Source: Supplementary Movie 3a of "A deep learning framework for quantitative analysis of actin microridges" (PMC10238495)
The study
The authors film microridges, actin-rich protrusions on the apical surface of outer epidermal (periderm) cells, in living, anaesthetised zebrafish embryos at about 48 hours post fertilisation. They segment them with a neural network and measure their shape and dynamics.

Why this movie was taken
It shows a square region from the centre of one tracked periderm cell over the yolk, used as the example for the flow analysis. The embryo is unperturbed and carries Tg(actb1:GFP-utrCH), which labels F-actin. Confocal periderm slices were averaged into one plane, and the network mask keeps only microridge pixels. Colour is image intensity (colour bar 0 to 255, blue low, red high); dark blue is masked background. Single panel, axes in µm, about 5.5 µm across. The printed clock runs from 0.0 to 23.4 min over 43 frames, about 0.56 min apart. The identification follows the caption, file order and axes; the caption itself gives no description.

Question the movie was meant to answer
How, if at all, do the shape, arrangement and intensity of microridges in this region change over time?

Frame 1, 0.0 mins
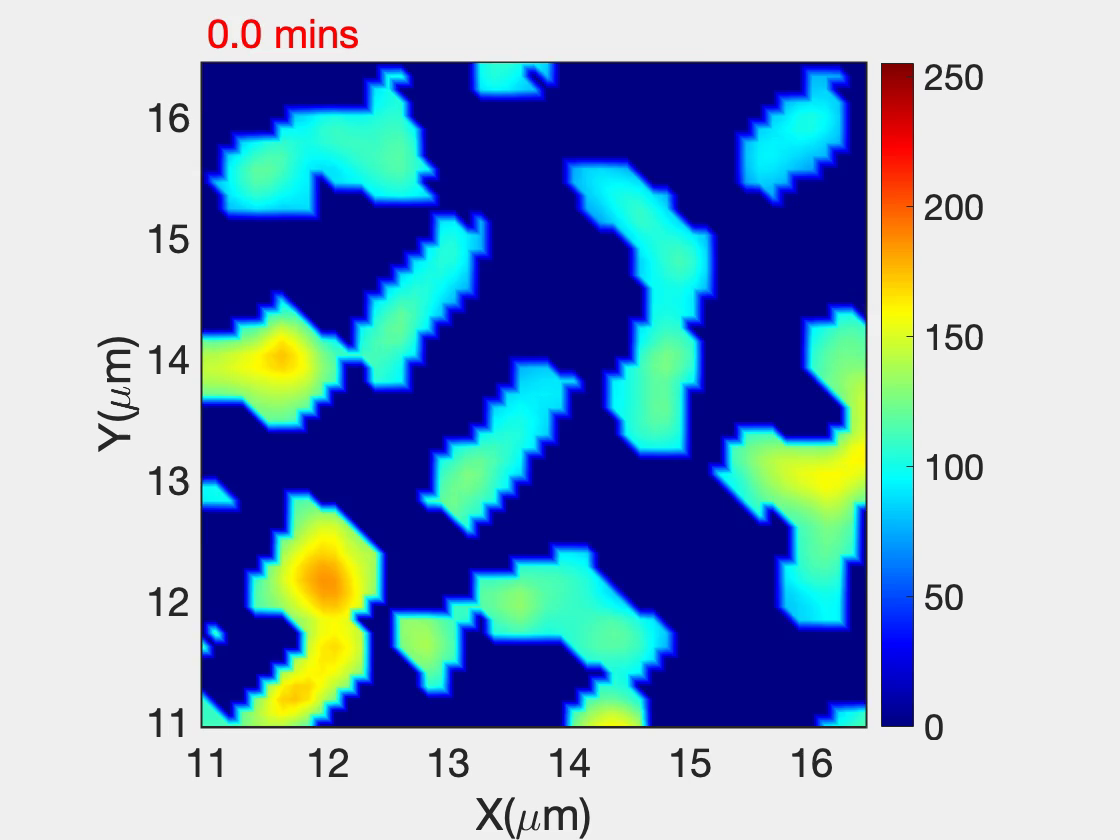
The apical cortex of a living periderm cell, the outermost layer of the embryo's skin, is holding a set of microridges: low, wall-like protrusions packed with F-actin. In other work on zebrafish periderm, ridges form when finger-like actin pegs coalesce, which needs Arp2/3-nucleated branched actin and contraction of the cortex, and keratins then stabilise them (PMC7535935). Once ridges are mature the part played by myosin II is less clear: blocking it left ridge length unchanged, while blocking Arp2/3 shortened ridges (PMC4309568). Ridges help organise the glycan layer on the skin (PMC6704121). GFP-utrCH binds F-actin, so its intensity reports local filament density, though averaging slices also makes taller ridges brighter. Each frame appears to be stretched to the brightest spot in its own cell, so ridges can be compared within a frame, but raw values only loosely between frames. With the embryo unperturbed, the movie asks how much this pattern remodels by itself over about 23 minutes.

In this frame the cell carries mostly short, separate ridges, about 1 to 2.5 µm long and half a micron wide as drawn by the mask, some straight, some curved and one branched. F-actin is uneven: most ridges sit near 100 to 120, while a thick curved ridge has a focus near 180, perhaps a dense or tall actin cluster. A thin neck links another actin-rich ridge to its slender neighbour, possibly a junction being made or broken; one frame cannot say which, and a neck this thin could depend on the mask. The mask also hides any weak cortical actin between ridges.

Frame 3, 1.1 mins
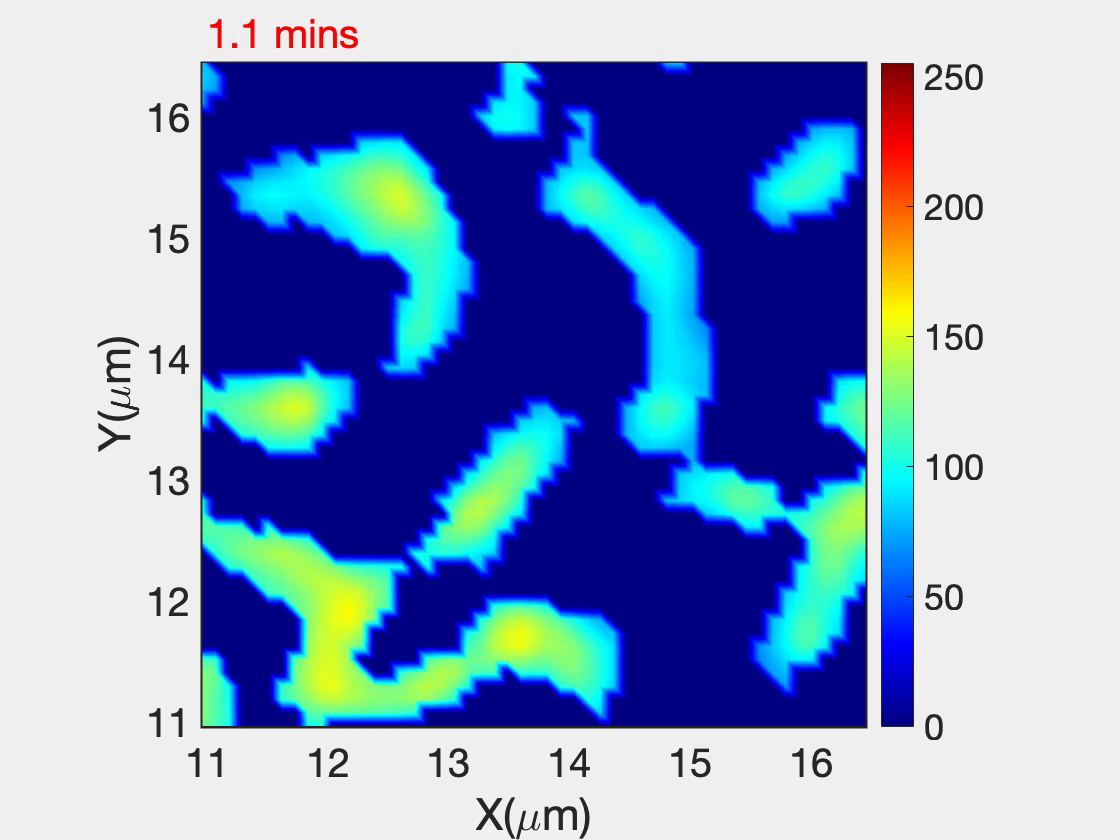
The periderm cell is already joining short ridges into longer ones, within about a minute. The slender ridge has lost its thin neck to the actin-rich ridge beside it, so that link was breaking or was only a mask effect. Its other end has met the curved ridge above, first through a narrow contact and now as one continuous arc. Lower down, the thick ridge has fused in the same stepwise way with a small peg-like piece and the bent ridge beyond it, and has gained an arm on its other side. Myosin II pulling on the apical cortex probably brings the ends together, with actin assembly filling the gap.

Links are also exchanged: the side arm of the branched ridge first lay continuous with the long ridge's foot, and now has only thin necks to both.

F-actin intensity surged above 200 in several ridges midway, then fell back; a brief pulse or a focus change could explain this. The shared shift of about 0.3 µm is probably bulk motion.

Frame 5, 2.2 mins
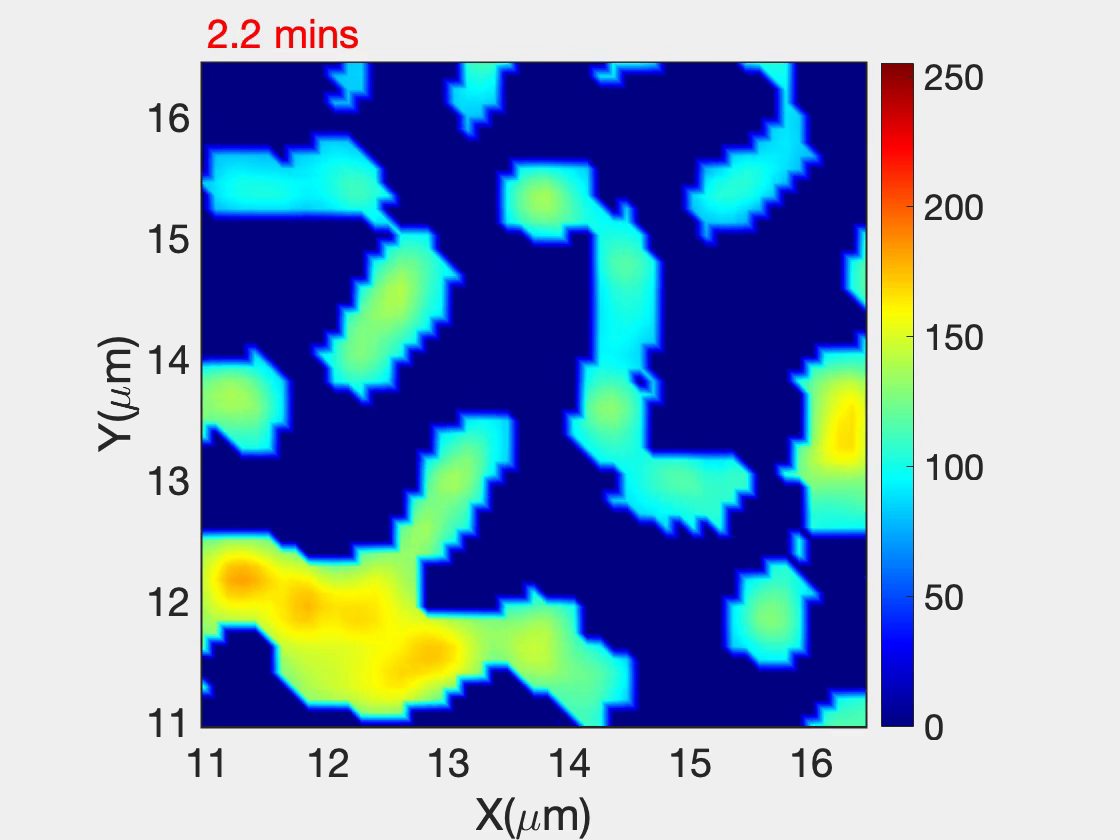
The periderm cell is making and breaking ridge links at the same time, so the short ridges are being rewired rather than steadily lengthened. The side arm switches partner: it let go of the ridge beside it first, then widened its thin neck to the long ridge's foot into a continuous bend. The ridge it left has since split, leaving a peg-like piece below an actin-rich block near 165. The upper arc, described earlier as continuous, has thinned back to a fine neck, so that fusion looks reversible.

The thick lower ridge first concentrated F-actin into one focus near 200 while its recent junctions narrowed or opened. It then became a broad mass, about 1 µm wide, with several foci near 170 to 180, joining the diagonal ridge and the bent ridge. Local contraction with new actin assembly could do this, but the mask may also be merging crowded ridges. The shared sideways shift of about 0.4 µm is probably bulk motion.

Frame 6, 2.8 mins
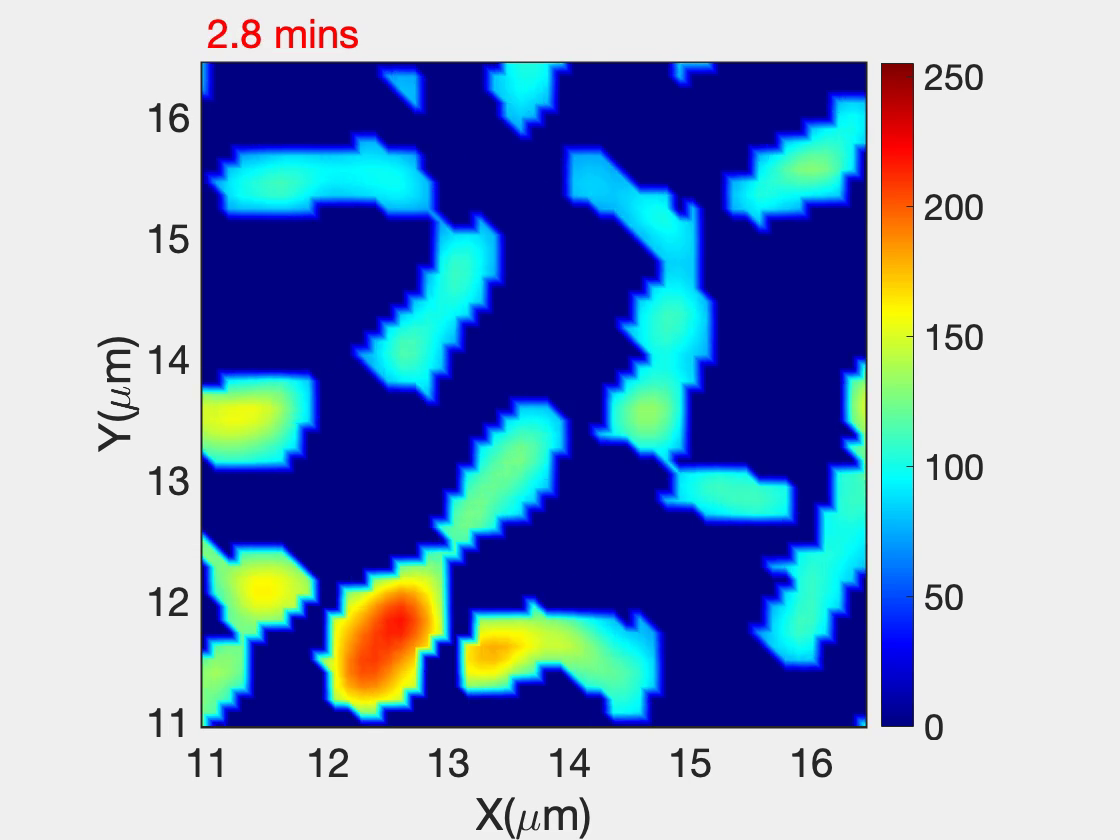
The periderm cell's largest actin assembly appears to break up within about half a minute, but mostly as a change in the mask. The broad mass is now three separate pieces, each lying roughly where one or more of its foci sat, allowing for a shared shift of about 0.25 µm. In the unmasked view of the same cell, the gaps on both sides of the central piece still hold at least three quarters of the contrast of the ridges they separate, so the pieces probably stay joined by weaker actin. What does change is concentration: the central piece has condensed into a compact oval, from about 1.7 to 2.5 times the cell's typical signal. Frame scaling alone lowers values by about 13% here, which explains part of the dimming elsewhere but not this rise. Myosin II may be pulling filaments into the focus, with added actin or greater ridge height also possible.

Other links weakened too: the diagonal ridge and the side arm each keep only a fine neck to their partners, while F-actin fell at the long ridge's upper end. Yet the peg-like piece has become a continuous ridge over 1.5 µm long, probably by rejoining the block's lower part, so weakening and joining coexist.

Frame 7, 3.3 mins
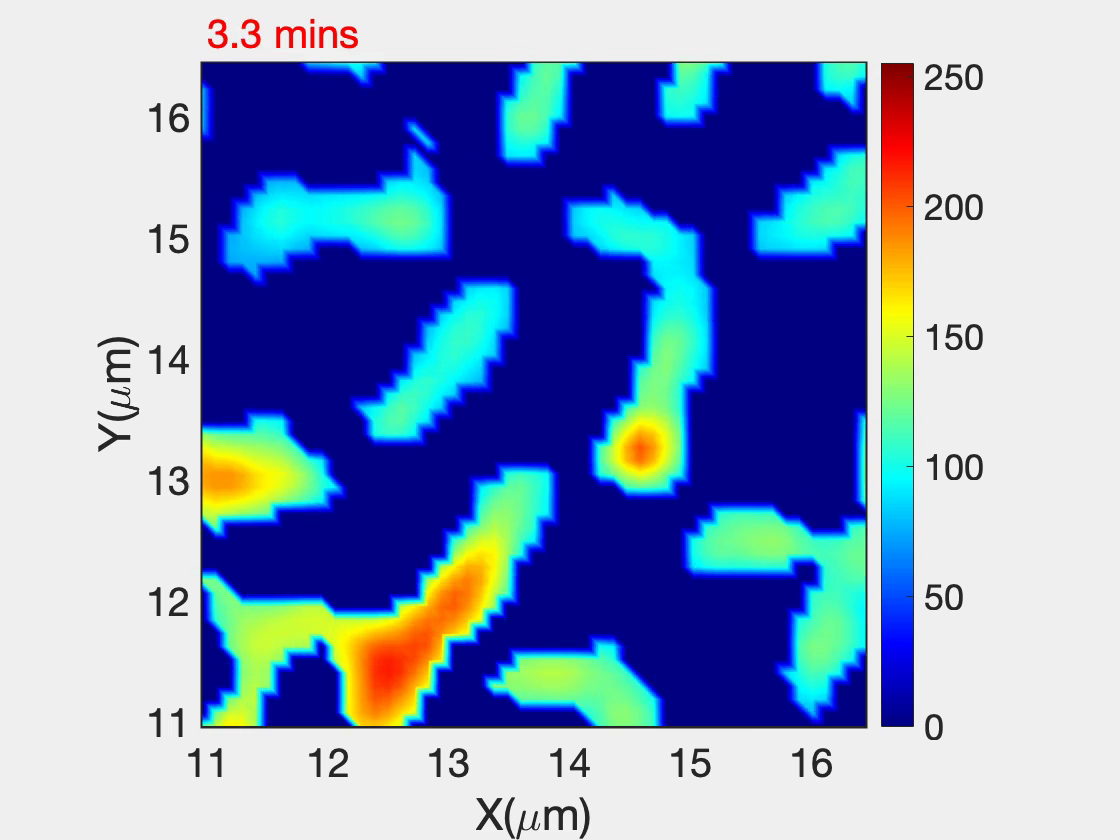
The periderm cell is strengthening links within the actin complex that had just appeared to come apart. Allowing for a shared shift of about 0.55 µm, F-actin now fills the former neck between the oval and the diagonal ridge, rising from roughly 130 to a second focus near 190. The oval has also gained a broad bridge to the piece on its other side, where the unmasked dip between them has all but gone. These junctions are actin-rich, so they are hard to blame on the mask alone, although they build on links that were never fully open. Probably new assembly and myosin-driven flow both feed them. The bent ridge remains detached in the mask and its near end dims, so the old mass is not simply returning.

Elsewhere, fine necks give way: the upper arc has parted, and the side arm has left the long ridge's foot to rejoin its earlier neighbour. The released foot brightens from about 130 to nearly 200, from 1.5 to 2 times the cell's typical signal, perhaps by retracting and compacting its actin, although tilting or heightening would look similar.

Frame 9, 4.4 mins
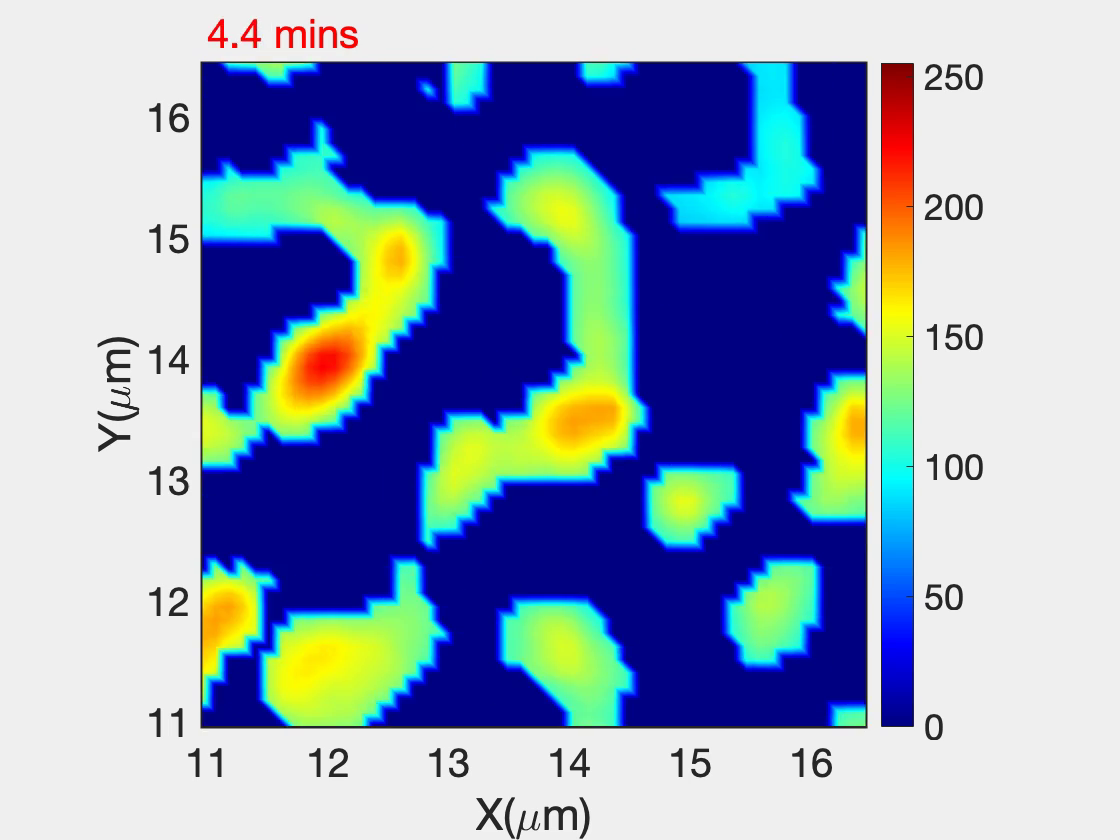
The periderm cell keeps handing segments from one ridge to another, and F-actin builds up in the recipients. The diagonal ridge first thinned and lost its second focus and the bridge to its left neighbour. Its upper end then separated and joined the long ridge's foot, making a continuous L. This is one of the clearer new links: the gap held little more than background signal beforehand in the unmasked view and shows no dip now. The remaining mass fell from about 210 to 160, so its earlier strengthening was short-lived.

The upper arc has re-formed, first as a narrow contact, then as a broad junction. The slender ridge in it climbed from about 110 to foci near 220 and 180, too unevenly for a uniform brightness change. Myosin-driven flow feeding new actin assembly would fit, though a local height increase could contribute.

The foot's earlier focus dimmed to about 115 before returning near 180 with its new partner, which argues against steady compaction after release. Meanwhile the side arm is now an isolated peg about 0.7 µm long, so fragmentation continues beside fusion.

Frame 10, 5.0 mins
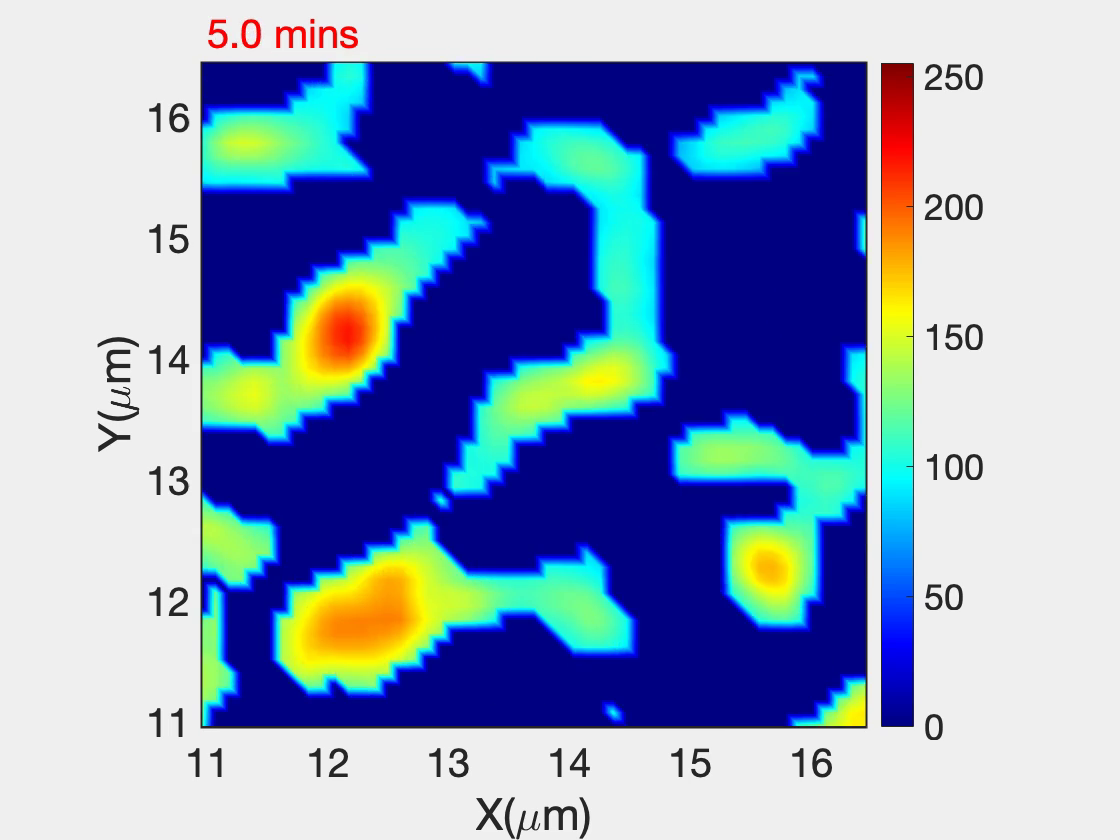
The periderm cell is still swapping ridge partners, with F-actin rising at some sites and falling at others within half a minute. The upper arc has broken again: the slender ridge's upper end dims from about 180 to 110 and parts from its neighbour, while its main focus stays near 215 and its other end gains a broad bridge to the next ridge. Weakened actin at the old junction, perhaps by disassembly or by flow toward the focus, would explain the release.

The isolated side arm did not vanish. It lengthened and joined both the ridge beyond it and a peg below, whose F-actin rose from about 135 to 175. The lower mass also recovered, from about 160 to 185, and now bridges to what is probably the bent ridge, so this old link can re-form.

The L-shaped ridge keeps its connection while its long arm thins and dims. Its corner reads slightly lower but is nearly unchanged against the rest of the cell, so F-actin can leave one arm without loosening the joint. The shared shift of about 0.55 µm is probably bulk motion.

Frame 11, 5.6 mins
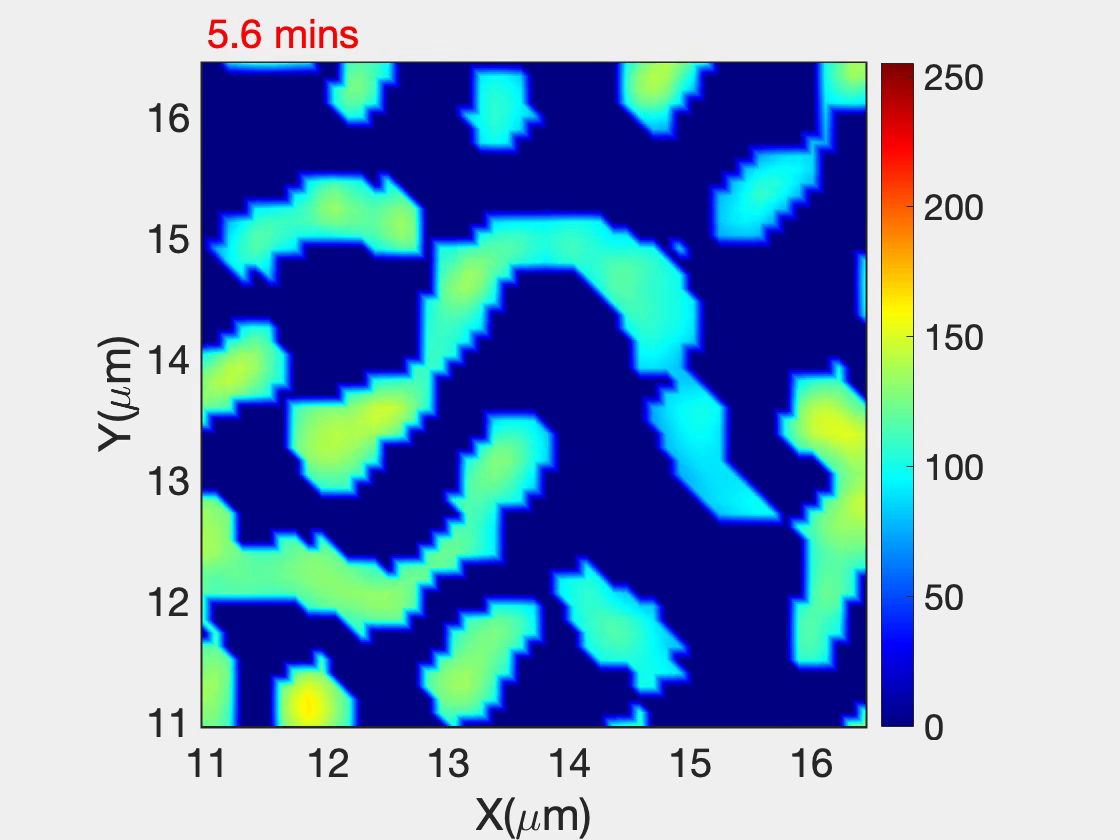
The periderm cell has probably not dispersed its F-actin here; this frame does not follow from the one before. Across the whole cell, neighbouring frames so far share about three quarters or more of their ridge pattern once bulk motion is removed, yet here the match drops to 0.3. Ridges far from any contact change as much as those beside the foci. Half a minute of remodelling would have to redraw the entire apical surface at once, so a frame from another moment of the recording is more likely than a burst of relaxation. The arch, the apparent break of the L and the missing foci should therefore not be read as partner swaps or dispersal.

Taken alone, the frame shows the same kind of surface in a more even state. F-actin in no ridge exceeds about 1.6 times the cell's typical signal, and a long arch is continuous at about 110 to 135. Long ridges can therefore hold together without dense foci, whatever moment this is.

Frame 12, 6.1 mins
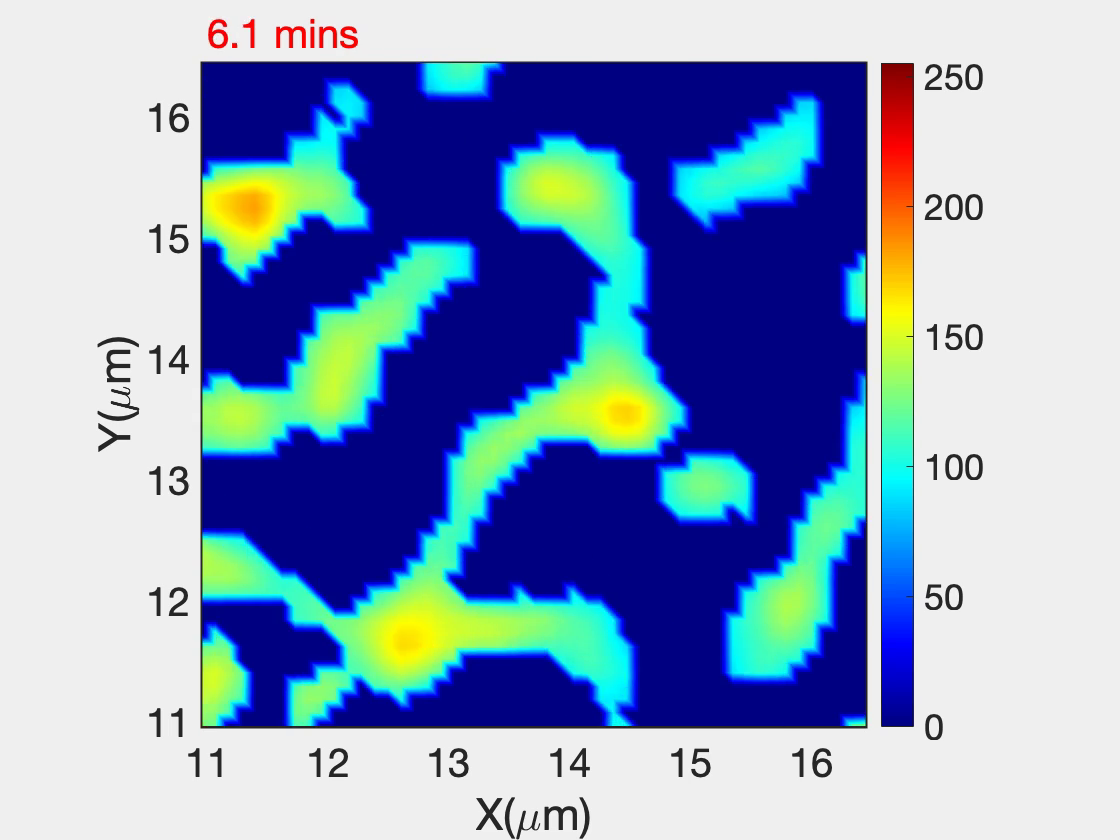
The periderm cell returns to the ridge pattern of 5.0 min, which fits the intervening frame being out of place, so the change to read is between 5.0 and 6.1 min. Allowing for a shared shift of about 0.45 µm, the L-shaped ridge has extended its free end down to the lower mass and joined it through a thin limb near 110 to 125. This makes a branched network more than 7 µm long from the upper arc to the lower ridges. Its corner keeps its F-actin, about 1.6 to 1.7 times the cell's typical signal, while the long arm above narrows.

F-actin evens out elsewhere. The slender ridge's focus falls from 2.1 to 1.5 times typical and the ridge stays joined to its lower neighbour. The lower mass falls only a little, from about 1.85 to 1.65, as it gains two side arms. The side arm has let go again and is an isolated peg, while the peg below it has merged into one smoother ridge beside it. A ridge near the upper corner instead rises from about 150 to 180. Spreading by turnover or relaxation beside local assembly would fit, though height may contribute.

